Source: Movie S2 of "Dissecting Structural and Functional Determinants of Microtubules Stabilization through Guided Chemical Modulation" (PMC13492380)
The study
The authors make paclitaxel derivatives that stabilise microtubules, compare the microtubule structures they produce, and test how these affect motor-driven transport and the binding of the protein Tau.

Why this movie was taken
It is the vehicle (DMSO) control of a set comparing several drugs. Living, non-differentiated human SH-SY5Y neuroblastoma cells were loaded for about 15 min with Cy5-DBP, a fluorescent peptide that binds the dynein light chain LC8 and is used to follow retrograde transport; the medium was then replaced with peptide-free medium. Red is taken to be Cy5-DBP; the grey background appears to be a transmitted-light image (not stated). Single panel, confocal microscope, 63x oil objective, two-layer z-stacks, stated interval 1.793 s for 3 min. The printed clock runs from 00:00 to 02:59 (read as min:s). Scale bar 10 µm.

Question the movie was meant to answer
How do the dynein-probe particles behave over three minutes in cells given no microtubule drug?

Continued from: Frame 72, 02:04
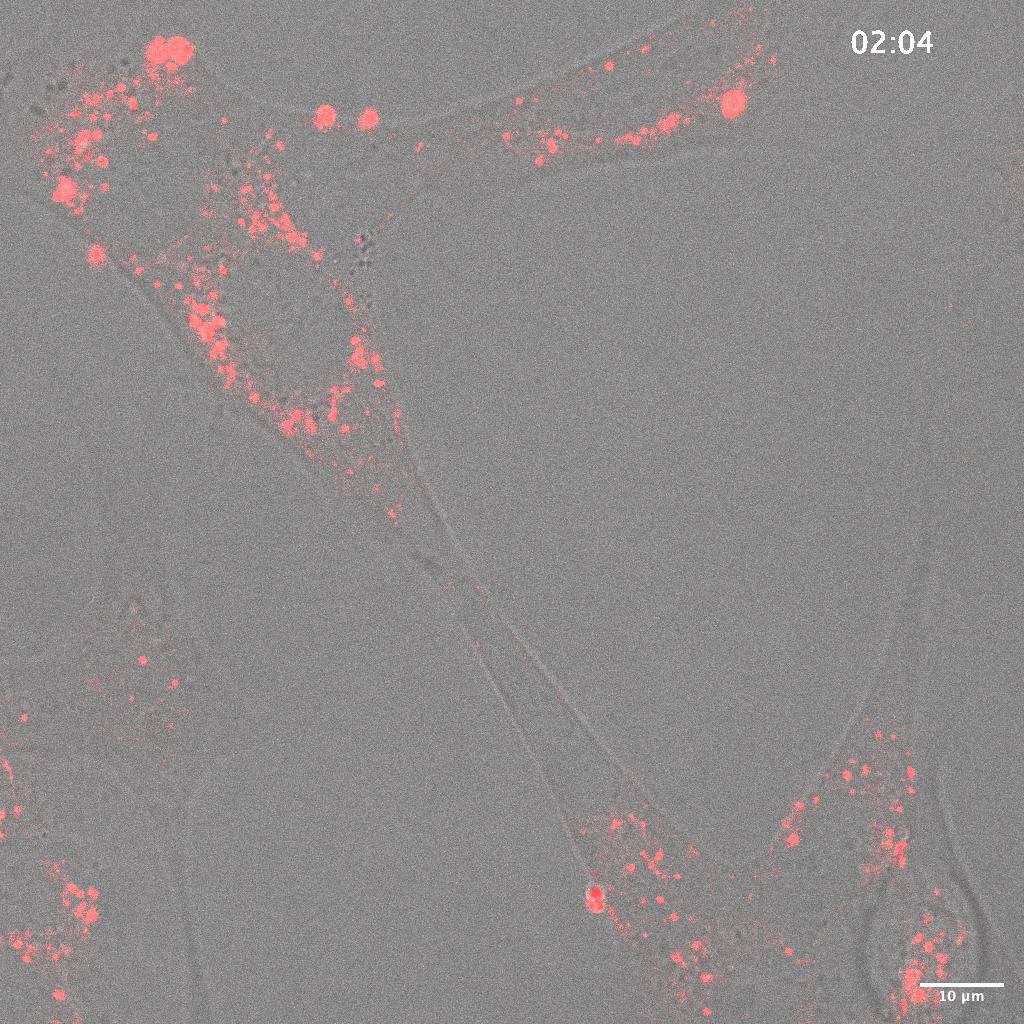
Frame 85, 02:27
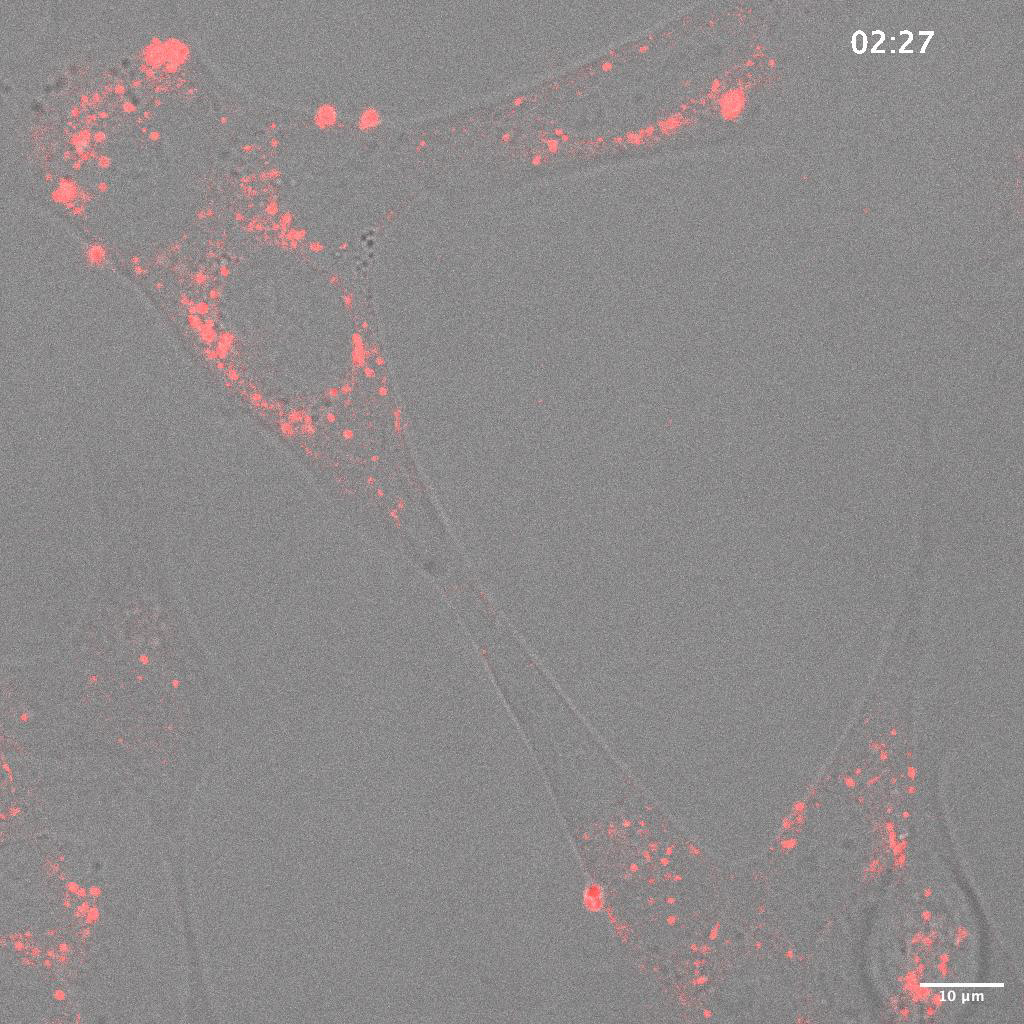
A vesicle in the enlarged cell makes a short outward run. Between about 02:15 and 02:25, a punctum lying between the nucleus and the base of the long process travels roughly 4 µm toward the process, at about 0.35 µm/s, passing close to another punctum on the way. It is again near that neighbour by 02:27. The run leads away from the nucleus, so kinesin is its likely motor if plus ends point outward here. The neighbours meet closely around 02:18, so the full length depends on not having swapped them.

Along the nuclear margins, the vesicles regroup. The group nearest the free edge is more compact again by about 02:22 to 02:27, and on the opposite margin separable puncta form an elongated body about 3 to 4 µm long. Vesicles lining up on a shared microtubule could produce that shape, but a tubular endosome or unresolved overlap is also possible.

The punctum at the process base stays confined. The brightest speck beyond it moves about 1.2 µm more toward the lower cell, and the process has thinned at its middle to about 4.5 µm, so the bulk withdrawal continues.

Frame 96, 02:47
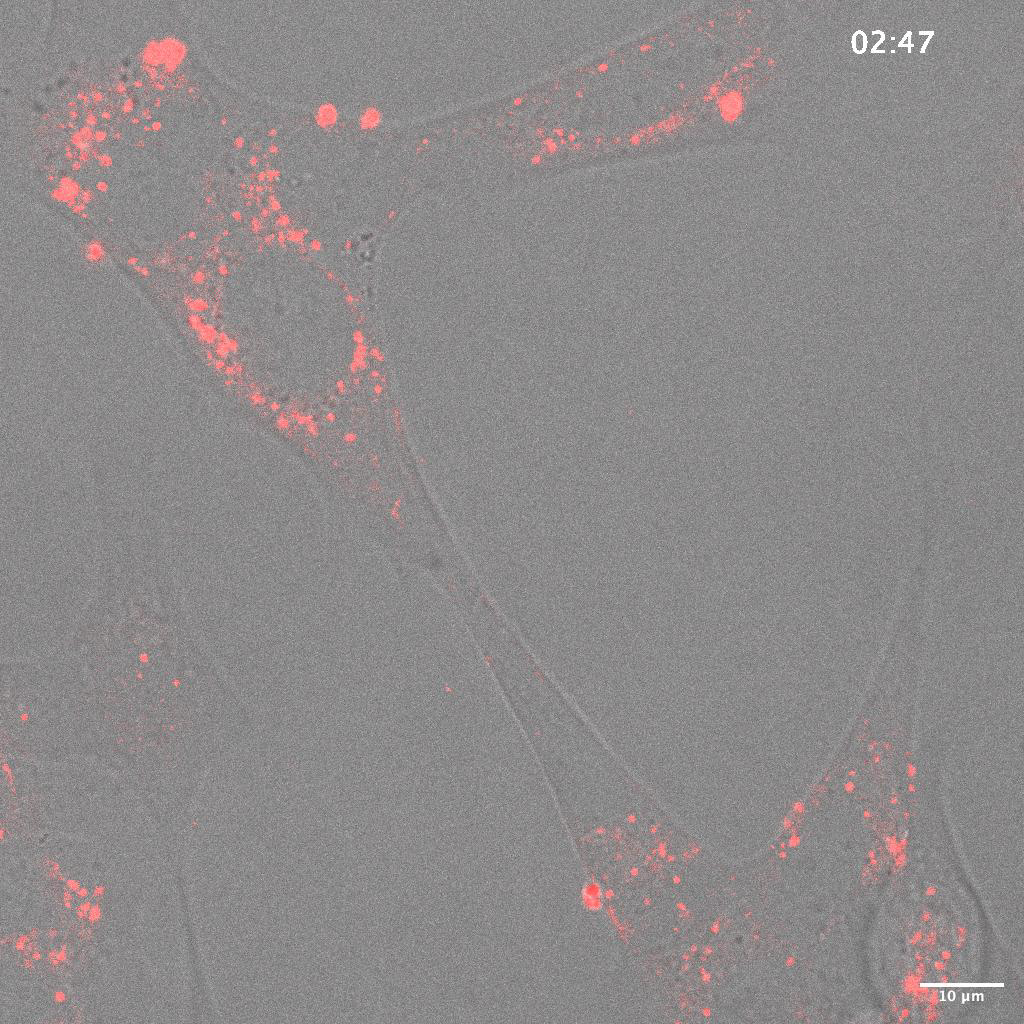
The probe-bearing vesicles stay in their perinuclear territories, and some of their groupings now last longer than others. On the enlarged cell's nuclear margin away from the free edge, the elongated body keeps its shape until about 02:43 and shows slightly separated puncta by 02:47. The group on the opposite margin holds its position but loosens somewhat. Neighbours held this steadily are probably tethered or crowded, with little net motor pull.

Above the nucleus, smeared signal appears as a branching string of round puncta by 02:47. Vesicles moving apart would produce this, but movement during the scan could smear them too. In the tapering cell, a streak along the nuclear margin draws into a more compact body, again fitting a local rearrangement.

In the long process, the brightest speck lies about 1 µm farther from the enlarged cell than at 02:27 and can be followed through the interval. It moves at about 0.05 µm/s with the unlabelled texture, so it is probably still riding the bulk flow toward the lower cell. No punctum crosses the process at motor speed.

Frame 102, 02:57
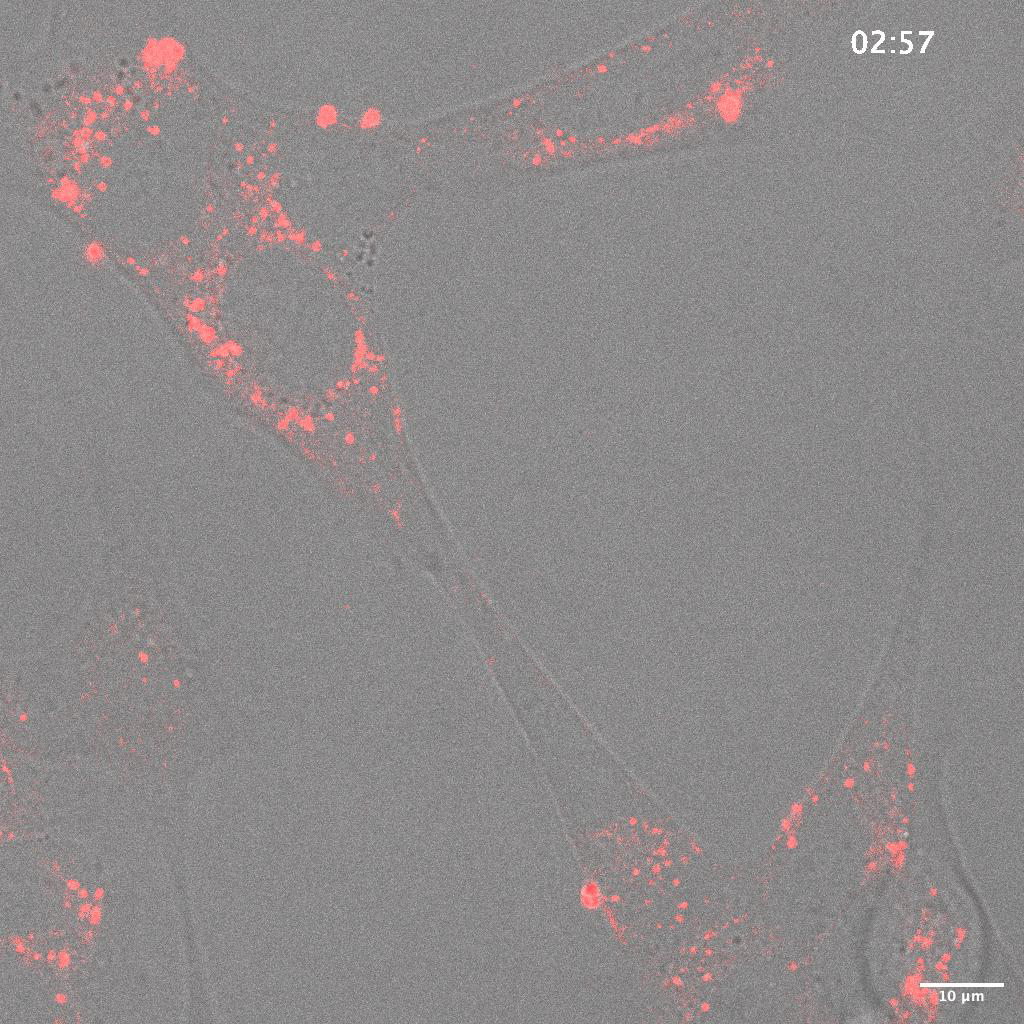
The probe-bearing vesicles end mostly confined around the nucleus, but one in the tapering cell makes a short run. Around 02:45 to 02:50, a punctum covers about 3 µm at roughly 0.5 µm/s toward the cell's narrowing end, then halts near marginal puncta. That is away from its nucleus, so kinesin would be expected if plus ends point outward.

In the enlarged cell, the dense group nearest the free edge divides into two compact clumps by about 02:52, while the puncta on the opposite margin form a fuller elongated body. Loose tethering with brief motor pulls could give both changes, though passive crowding could suffice.

Near the root of the long process, a streak of roughly 3 µm along the cell edge brightens from about 02:50 without moving. It has been there since the start and had only faded, and the whole field's probe signal rises slightly at the same time, so vesicles returning to focus explain it better than new arrivals.

The specks farther along still creep toward the lower cell, by about 0.3 to 0.8 µm, so the flow has slowed but not stopped. The vehicle baseline is mostly confined movement with occasional short runs; dynein activity itself is not measured here.

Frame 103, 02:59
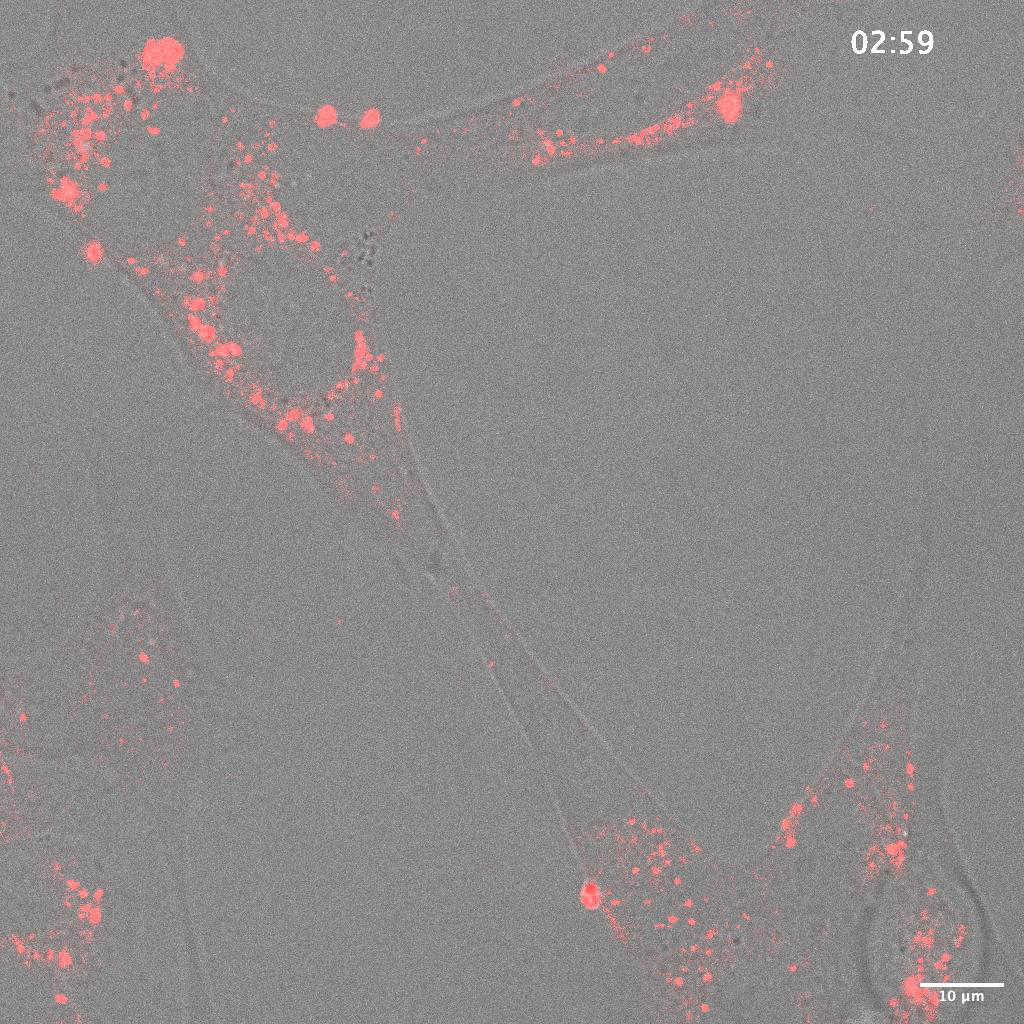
The vesicles carrying the probe barely move in the last two seconds, so the recording ends with the perinuclear pool in place. In the enlarged cell, the two clumps nearest the free edge, the elongated body on the opposite margin and the group at the nuclear end facing the long process all keep their size and position. The beads above the nucleus look slightly different, but their outline fluctuates this much between most neighbouring frames, so I read no motor pull or regrouping into it.

The streak at the root of the process also holds position, as probably tethered or stalled vesicles would. The specks along the process hardly shift, which is expected: at the flow speed they would move only about 0.1 µm in this time. The vehicle baseline is a persistent perinuclear pool with mostly confined motion and a few short runs, which neither proves nor excludes dynein activity.

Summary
Cells take up the dynein probe and hold it in puncta, probably vesicles. Dynein can pull such cargo toward microtubule minus ends near the nucleus and kinesins can pull it outward, while tethering and crowding limit both. In the enlarged cell, a perinuclear pool persists from 00:00 to 02:59 while neighbours pair, line up and separate over 1 to 3 µm. Loose tethering with brief pulls is likely, though passive jostling could suffice.

Two further kinds of motion stand out. The contents of the long process flow in bulk toward the lower cell throughout: unlabelled texture and specks on both edges move together at about 0.05 to 0.07 µm/s, one speck by about 10 µm, and the lower cell's front rank of puncta withdraws about 8 µm. A few single vesicles make short, directed runs of about 2 to 5 µm at 0.2 to 0.6 µm/s. Some large marginal bodies shift by up to about 2 µm over the movie.

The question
The movie answers this partly. Without a microtubule drug, most probe particles are confined: tracked puncta move a median of about 0.45 µm in 11 s, and nine in ten move less than about 1.5 µm. Rare short runs appear in the lower cell and the left-margin cell near 01:45, at the enlarged cell's process base near 02:20, and in the tapering cell near 02:47; one speck moves upstream in the process near 01:10. The runs at 02:20 and 02:47 lead away from the nucleus, and the direction of the others is uncertain, so no run can be called retrograde. The slow drift along the process is bulk flow and should not be counted as motor transport when particle displacement is measured. Crowding hides other runs and limits speeds to isolated puncta. This baseline neither proves nor excludes dynein activity, and drug effects need the companion movies.

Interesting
1. The process thins at its middle by about a third, from 6.5 to 4.5 µm between 00:00 and 02:27, while its contents move into the lower cell and its wider end does not narrow. I am confident of the flow, less of the cause. Actomyosin contraction is one candidate. Another is motors sliding the microtubule array: in mouse neurites the whole array moves toward the cell body, enhanced by membrane-bound dynein, but at about 0.5 µm/min, roughly eight times slower than here (PMC9635824). Labelled microtubules with blebbistatin, compared with a dynein inhibitor, would separate these.

2. Dark granules beside the enlarged cell's nucleus stay largely free of probe while puncta nearby are bright. They may be lipid droplets or vesicles the peptide does not enter. I am fairly sure of the contrast, unsure of identity. BODIPY, LysoTracker and endosome markers would test this.

3. The large body on the upper left cell looks two-lobed at 01:01 and 01:42 but more rounded by 02:59, while shifting about 2 µm. Aggregates could be settling together on a moving surface, or vesicles clustering inside; focus could contribute. My confidence is low. Quenching extracellular Cy5 and taking full z-stacks would show which side of the membrane it is on.

